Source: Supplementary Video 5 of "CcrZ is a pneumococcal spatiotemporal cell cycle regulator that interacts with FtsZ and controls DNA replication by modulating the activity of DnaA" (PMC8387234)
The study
The authors study CcrZ, a protein of initially unknown function that is conserved in most Firmicutes, mainly in the oval, chain-forming bacterium Streptococcus pneumoniae (strain D39V). They remove or tag proteins and film live cells growing on pads.

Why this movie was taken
It tests the relation between CcrZ and FtsZ, the tubulin-like cytoskeleton protein that forms the Z-ring used in cell division. CcrZ is fused to the red fluorescent protein mKate2. The native ftsZ gene is deleted and a second copy is under an IPTG-inducible promoter, so FtsZ can be supplied or depleted. Left panel, labelled FtsZ +: FtsZ present. Right panel, labelled FtsZ -: FtsZ being depleted. Grey is phase contrast, in which cells look dark; red is CcrZ-mKate2, with the brightest signal appearing yellow to white. Epifluorescence time-lapse at 37 °C, one image every 10 min; the printed clock, read as h:min, runs from 00:00 to 04:10. Scale bar 3 µm.

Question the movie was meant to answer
Where is CcrZ in the cells over time, and does this depend on FtsZ?

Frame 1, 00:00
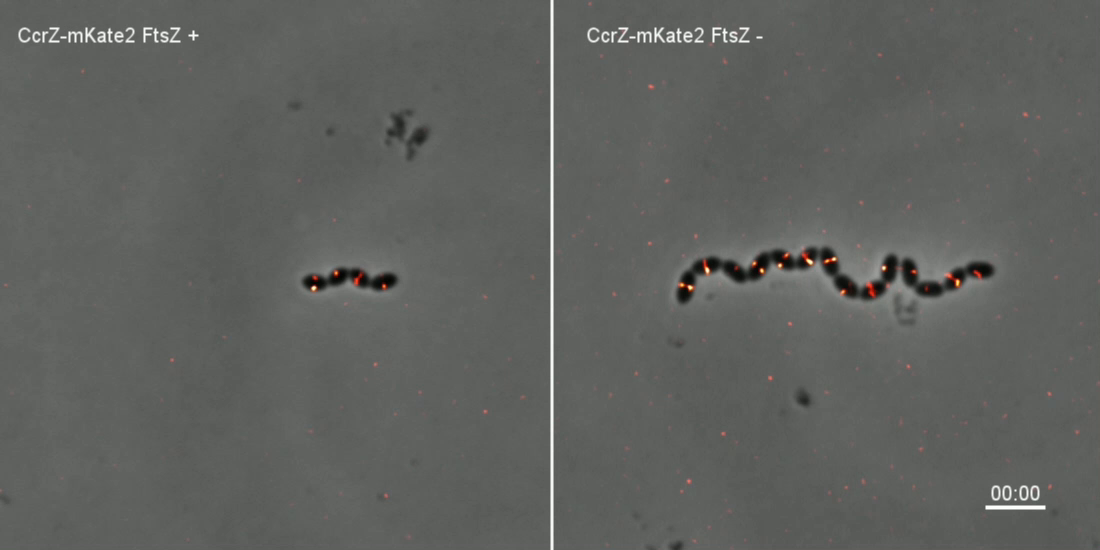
Pneumococci are oval cells that stay joined in chains and divide across their middle. FtsZ, a tubulin-like GTPase, polymerises under the membrane there into the Z-ring, which recruits the machinery that builds septal and peripheral wall; in pneumococcus, both growth and division depend on this midcell site. As each cell elongates, FtsZ moves to the two future daughter equators, so the ring position is handed on each generation. The experiment asks whether CcrZ takes its place from FtsZ: with ftsZ under IPTG control, cells either keep making FtsZ or must dilute and degrade what they inherited.

At the start, CcrZ already sits at the division plane in both strains. In many cells CcrZ-mKate2 forms a band across the short axis or a pair of spots at opposite edges, as expected of a ring seen side-on; others show one spot or only faint signal, perhaps because of cell-cycle stage, low protein or focus. The short FtsZ-supplied chain and the longer depletion chain share normal oval shapes and similar CcrZ placement, so the depleted cells probably still hold enough FtsZ for working rings. This is therefore a baseline: midcell CcrZ is compatible with FtsZ dependence but does not yet show it.

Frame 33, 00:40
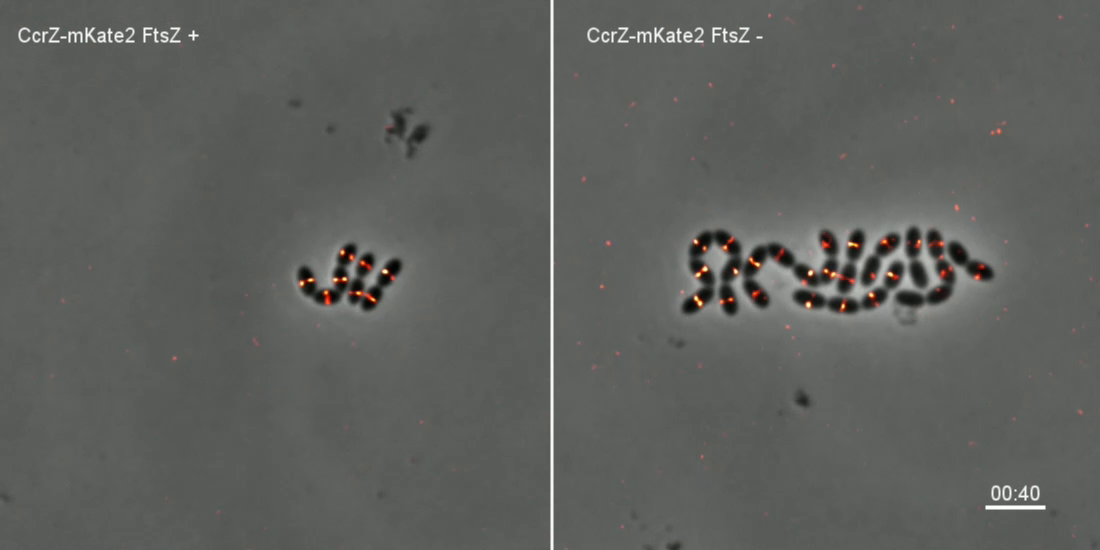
Both populations go through roughly one round of growth and division, and CcrZ is handed on to the daughters' new division planes. The FtsZ-supplied chain goes from about four cells to eight or so, and the depletion chain also roughly doubles. Midway, some dividing cells carry two CcrZ bands or spot pairs instead of one; afterwards most newborn cells have a band at their own middle. This matches the path known for FtsZ, which leaves the closing septum for the daughter equators.

The depletion cells remain oval and keep constricting, so they are probably still building rings from inherited FtsZ, which each division dilutes. A few have little CcrZ signal, but faint cells were present at the start, so this is not yet evidence of loss. Because linked siblings elongate within the chain, it buckles and folds into side-by-side rows, and some links seem to hinge or part. CcrZ thus tracks the division cycle, but dependence on FtsZ remains untested.

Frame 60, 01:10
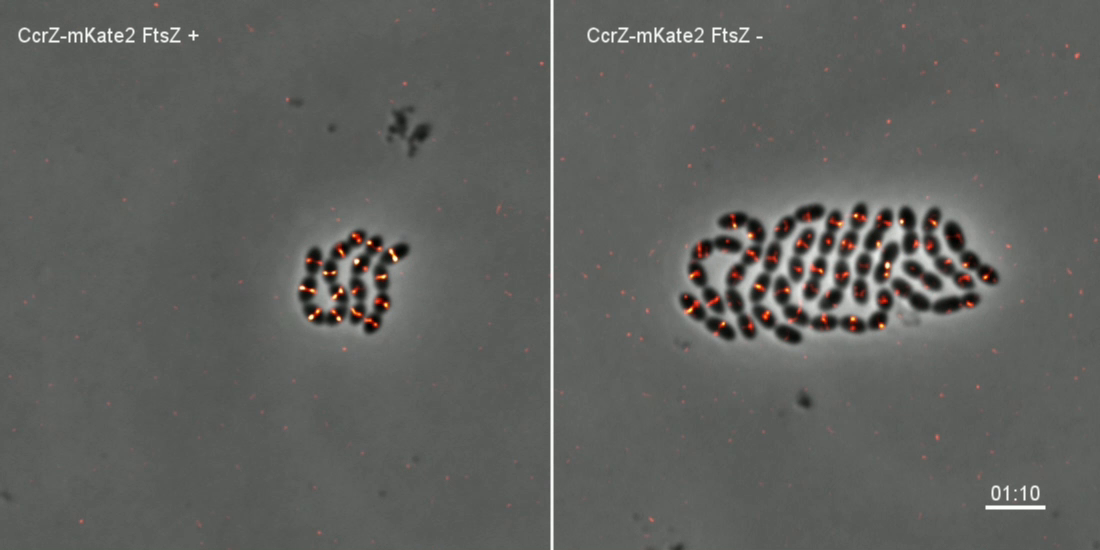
The FtsZ-depleted cells are still dividing, but CcrZ's hold on the division plane may be starting to slip. Both populations go through about another round of growth: the FtsZ-supplied chain nears sixteen cells, and the depletion chain comes close to doubling, with most cells still oval and constricted. Inherited FtsZ therefore probably still supports cytokinesis, though each division shares it among more cells.

In the FtsZ-supplied cells, CcrZ-mKate2 keeps returning to compact bands or spot pairs at new midcells. The depletion cells still show crisp bands at 00:50, but from 01:00 more of them carry dim, broken or off-axis patches, alongside siblings with normal midcell signal. One possibility is that rings are becoming sparse or incomplete in cells that inherited less FtsZ. Tilted rings, focus or relocation between division sites could look similar, so the change is suggestive only. Bleaching alone would not explain the disordered placement.

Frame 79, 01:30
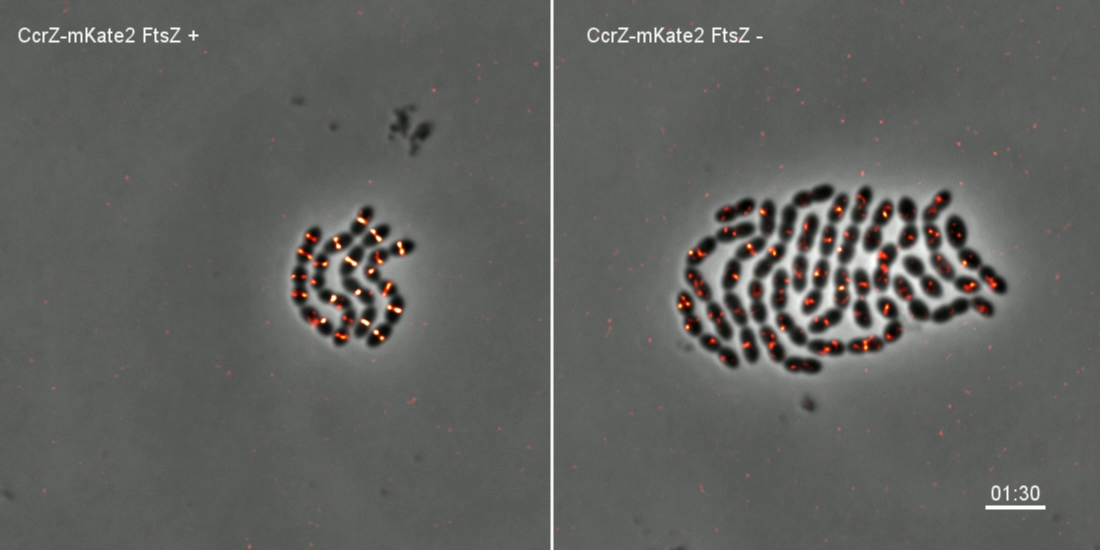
The depleted cells are now losing ordered placement of CcrZ, while the FtsZ-supplied cells keep it. With FtsZ supplied, CcrZ-mKate2 again forms sharp bands or spot pairs across most cells, as the growing chain buckles further. In the depletion chain a few crisp bands remain at 01:20, but by 01:30 most cells carry single spots, uneven clusters or faint patches, many away from the middle. This strengthens the earlier, tentative reading of slipping: relocation between division sites should give paired bands, as in the supplied cells, and this disorder has lasted and spread.

The depleted cells still enlarge and many still show constrictions, so growth has not stopped and CcrZ is disturbed before any obvious collapse of cell shape. Probably FtsZ has fallen too low to build full rings, leaving CcrZ with fragments or no scaffold. The remaining clusters mean CcrZ is still present, though the movie cannot tell whether FtsZ holds it directly or through another ring protein.

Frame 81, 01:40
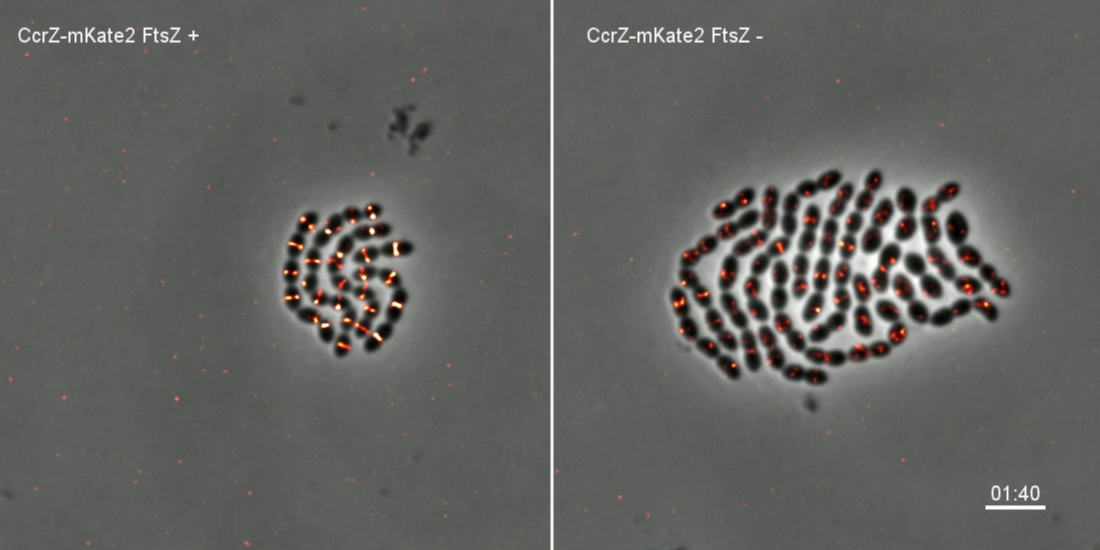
The FtsZ-depleted cells are finishing constrictions already under way, but most fail to assemble CcrZ at their next midcells. Several pairs that shared a shallow waist at 01:30 are now distinct, rounder siblings, yet most carry only dim, scattered CcrZ-mKate2 specks. Pneumococci losing FtsZ can in other work still complete a division, while EzrA, another ring protein, stays at old septa and fails to reach daughter equators (PMC8687745); CcrZ may be losing its place in the same way. A few cells still show a bar or spot pair across the middle, fitting uneven inheritance of FtsZ.

The brightest CcrZ level has fallen by about 40% since 00:40, but the mean signal per cell area by only about 20%, while FtsZ-supplied siblings imaged at the same intervals stay bright. CcrZ has therefore mostly dispersed, with little room for bleaching or loss of protein.

Most depleted cells keep their normal width, so CcrZ disorder precedes swelling in the population. The plumpest cell has had almost no focused CcrZ since 00:30 and has nearly doubled its area without dividing; it probably inherited little FtsZ, and unfocused wall synthesis now widens it.

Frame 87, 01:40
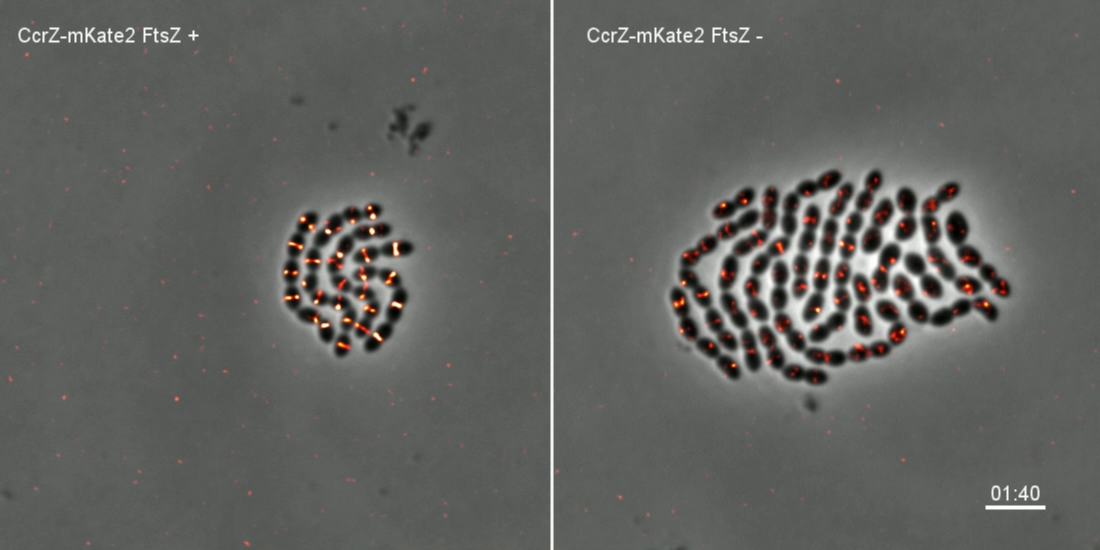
No biological time passes here: the clock stays at 01:40 and every cell keeps its shape and its CcrZ-mKate2 pattern, so this is the same time point held on screen. The stillness therefore says nothing about how stable the CcrZ clusters are, or whether growth has paused.

The held image does show how unevenly the FtsZ-depleted cells are affected. Some plump cells have almost no CcrZ signal, whereas a rounded cell at one chain end has several bright, irregular patches and a few narrower cells still have a bar or spot pair across the middle. The bright but disordered cell suggests that CcrZ can lose its place without being lost itself, so falling protein levels alone probably do not explain the disorder.

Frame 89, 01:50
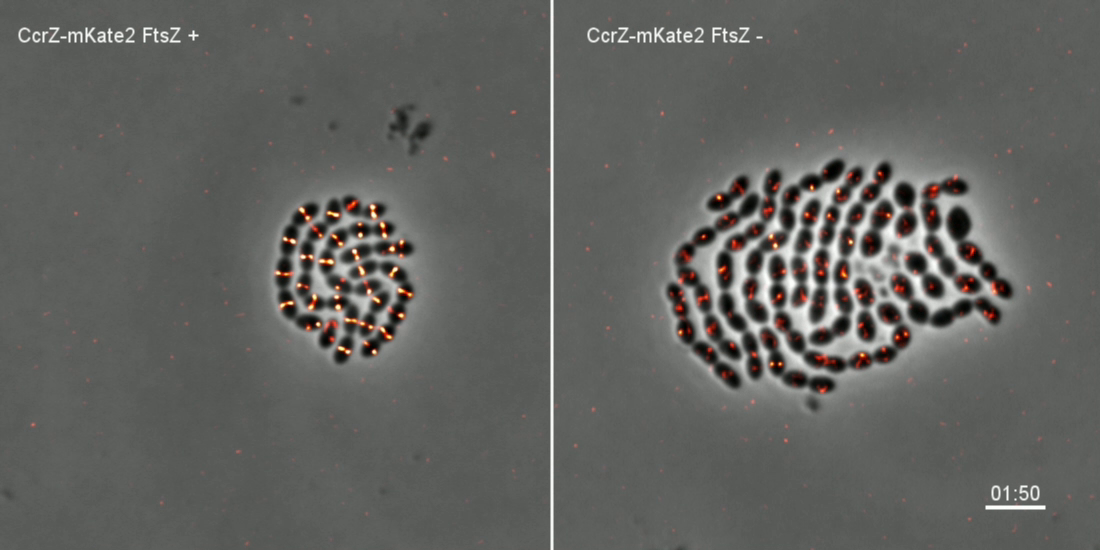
Loss of FtsZ now appears to be costing some cells their envelope integrity: in the interior of the depletion chain, a constricted pair that was phase-dark and carried CcrZ-mKate2 patches at 01:40 is reduced to pale, fragmented remnants with almost no signal by 01:50. Pale remnants mean the dense cytoplasm has escaped, so the pair lysed within one 10-min interval. Probably wall synthesis and cutting fell out of balance at a poorly organised septum. In other work, the lysis of FtsZ-depleted pneumococci requires the autolysin LytA (PMC8687745), which may act here too. Plumper cells nearby, and the plumpest one at the colony's edge, now larger and nearly free of focused CcrZ, remain intact, so swelling by itself does not burst a cell at once.

The surviving depleted cells keep enlarging, mostly with scattered CcrZ specks and short off-axis streaks; a few still hold a spot pair across the middle, so some rings probably persist. FtsZ-supplied cells keep multiplying with sharp CcrZ bands and show no lysis, which ties the lysis to depletion, though one event is limited evidence.

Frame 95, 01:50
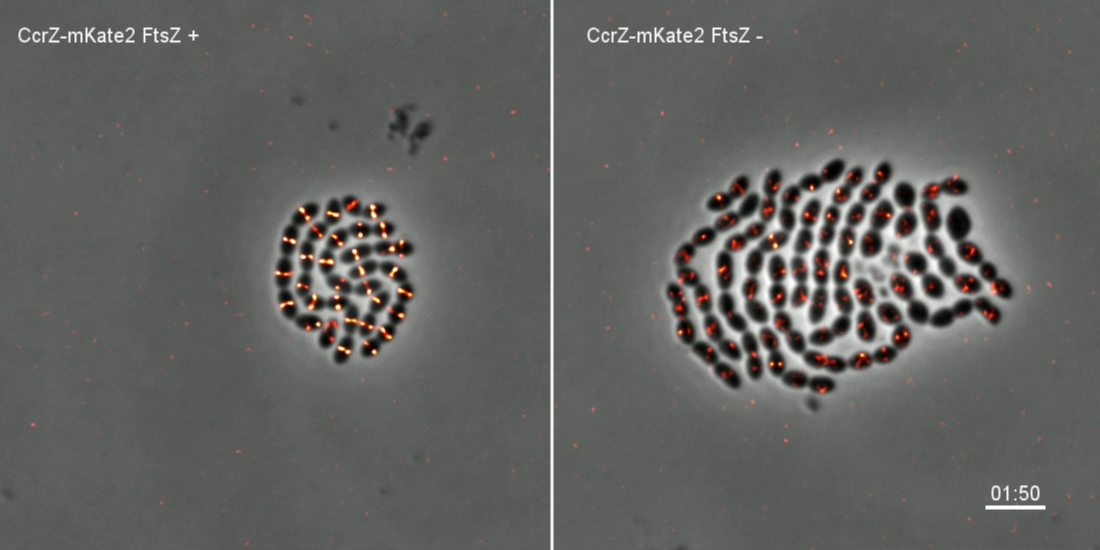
The bacteria are at the same time point, 01:50, and neither cell shape nor CcrZ-mKate2 pattern changes, so this held image says nothing about whether the CcrZ clusters are stable or whether lysis has stopped.

It does show that the FtsZ-depleted cells are out of step with one another. Within single chains, a cell with two bright CcrZ spots facing each other across its middle, probably a surviving ring seen edge-on, lies near siblings with only specks, slanted streaks or almost no focused signal. Some nearly signal-free cells are plump, but others are still close to normal width, so loss of CcrZ focus does not require visible swelling. Uneven inheritance of the remaining FtsZ could explain this mixture, though cell-cycle stage and focus may add to it. The streaks and patches suggest that some CcrZ is still in local assemblies, perhaps on FtsZ fragments or other division proteins, rather than evenly dispersed.

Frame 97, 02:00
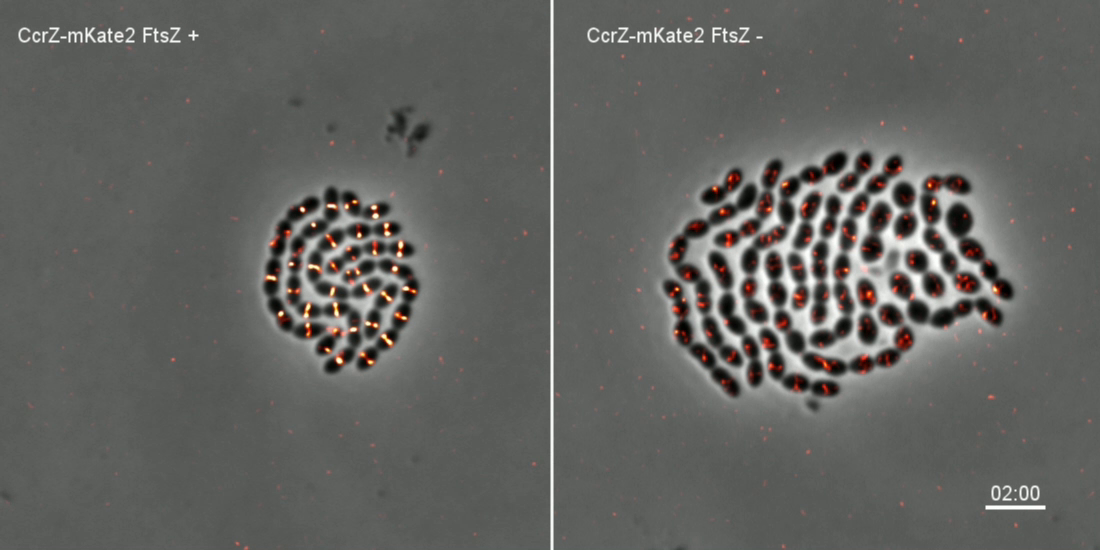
The FtsZ-depleted cells are losing some of their last ordered CcrZ sites, and the protein spreads into smaller assemblies instead of moving to new midcells. Two cells that had clear CcrZ-mKate2 spot pairs at 01:50, one at a chain end and one near the lower edge, now hold scattered specks or irregular patches. A third, which had two bright adjacent spots, now has several short streaks along its length. I called such pairs probable surviving rings; if so, they came apart within 10 min, but some may have been only transient clusters. FtsZ probably now falls short of what a closed ring needs, leaving CcrZ on short filaments or other division proteins.

FtsZ-supplied cells keep multiplying and renewing sharp midcell bands. The depleted cells still enlarge, the plump ones stay intact, and the lysed pair's remnants fade without clear new lysis, so losing CcrZ order is not immediately lethal.

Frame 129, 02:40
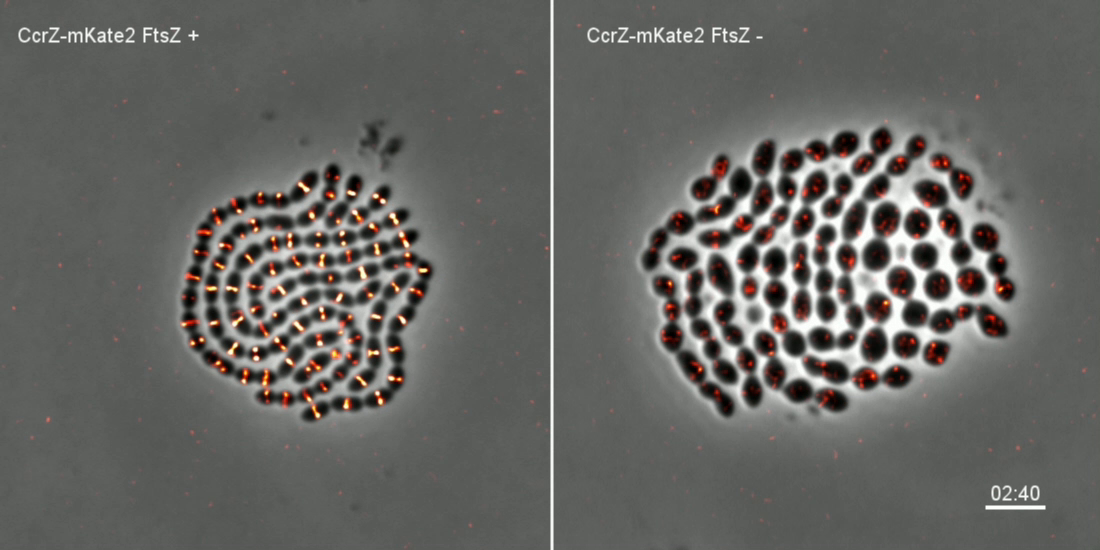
The FtsZ-depleted cells now grow largely without dividing. Many swell toward spheres while their number stays near 100, as wall synthesis has probably lost its midcell focus and turgor rounds the cells. Some narrower central cells remain oval with shallow waists, so depletion is still uneven. CcrZ-mKate2 is now mostly dim specks scattered over the cell, with few convincing bands, although total CcrZ signal in the colony has not fallen. CcrZ therefore still forms or joins small assemblies, but no longer finds a division plane.

Lysis also recurs. A plump cell near the outer edge is lost by 02:20, leaving a gap with pale remains; the plumpest cell, close by, enlarges until 02:20 and is gone by 02:30, with debris nearby; and a cell inside the chain becomes a pale ghost over that same interval. Swelling may raise the risk with a delay, though the ghost cell was less swollen.

The FtsZ-supplied chain meanwhile roughly doubles, keeps its oval shapes and places sharp CcrZ bands at successive midcells, strengthening the case that ordered CcrZ placement depends on FtsZ, directly or through other ring proteins.

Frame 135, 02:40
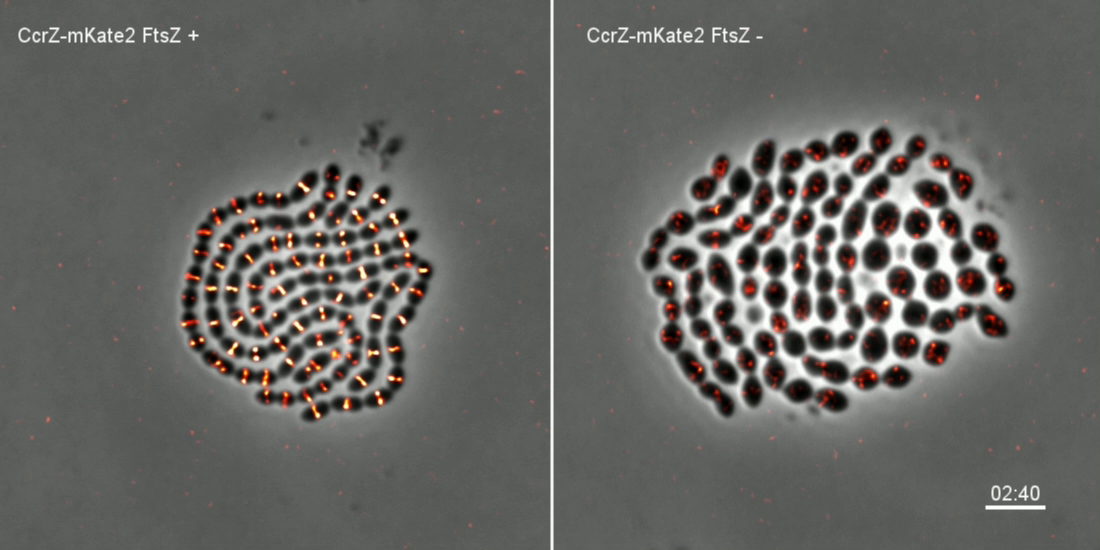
The bacteria are still at 02:40, with cell shapes and CcrZ-mKate2 patterns unchanged, so this held image says nothing about how stable the CcrZ bands or specks are.

It does show what FtsZ-supplied cells preserve. Although their chain is tightly coiled, almost every CcrZ band lies across its own cell's long axis, turning with the chain around each bend. Many bands are brighter at their two ends than between them, as expected of a membrane-associated ring seen side-on. CcrZ position therefore follows each cell's own division plane, not the crowding of its neighbours. A few of these cells have weak or no focused signal, so a missing band in one cell is not diagnostic of FtsZ loss. In the depleted cells the difference is population-wide: specks lie at varied positions, in both the rounded cells and the narrower oval ones, so swelling alone probably does not explain the lost order.

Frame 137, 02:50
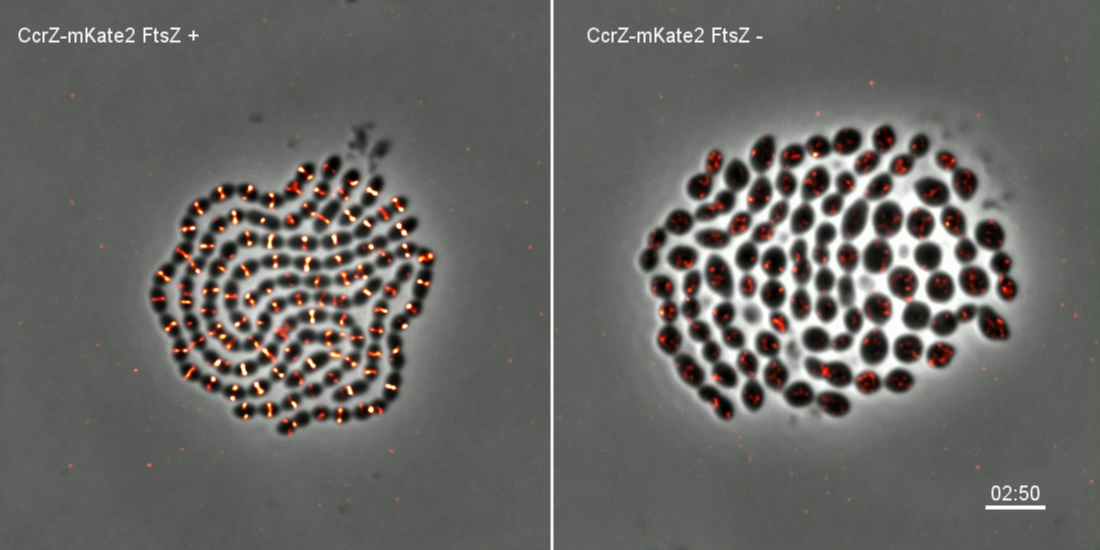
The two populations are diverging further. FtsZ-supplied cells keep growing and dividing, which pushes their coiled chain outward, and most place CcrZ-mKate2 in bands across their own middles. A few dividing regions show broken or clustered signal, perhaps CcrZ moving to daughter sites, although overlapping neighbours could look similar.

The FtsZ-depleted cells enlarge only slightly and show no clear new divisions. CcrZ specks take up different positions inside the same cells without gathering at midcell. One large sphere with almost no focused signal at 02:40 now has several specks near its edge, so its earlier darkness did not mean that it had lost CcrZ; assembly, movement or focus could explain their appearance.

Envelope failure probably continues: an oval cell in the lower interior disappears from its row, and a narrow central cell turns paler, suggesting loss of cytoplasm. Neither was among the most swollen, so extreme rounding is not required for lysis; a faulty septum may be enough.

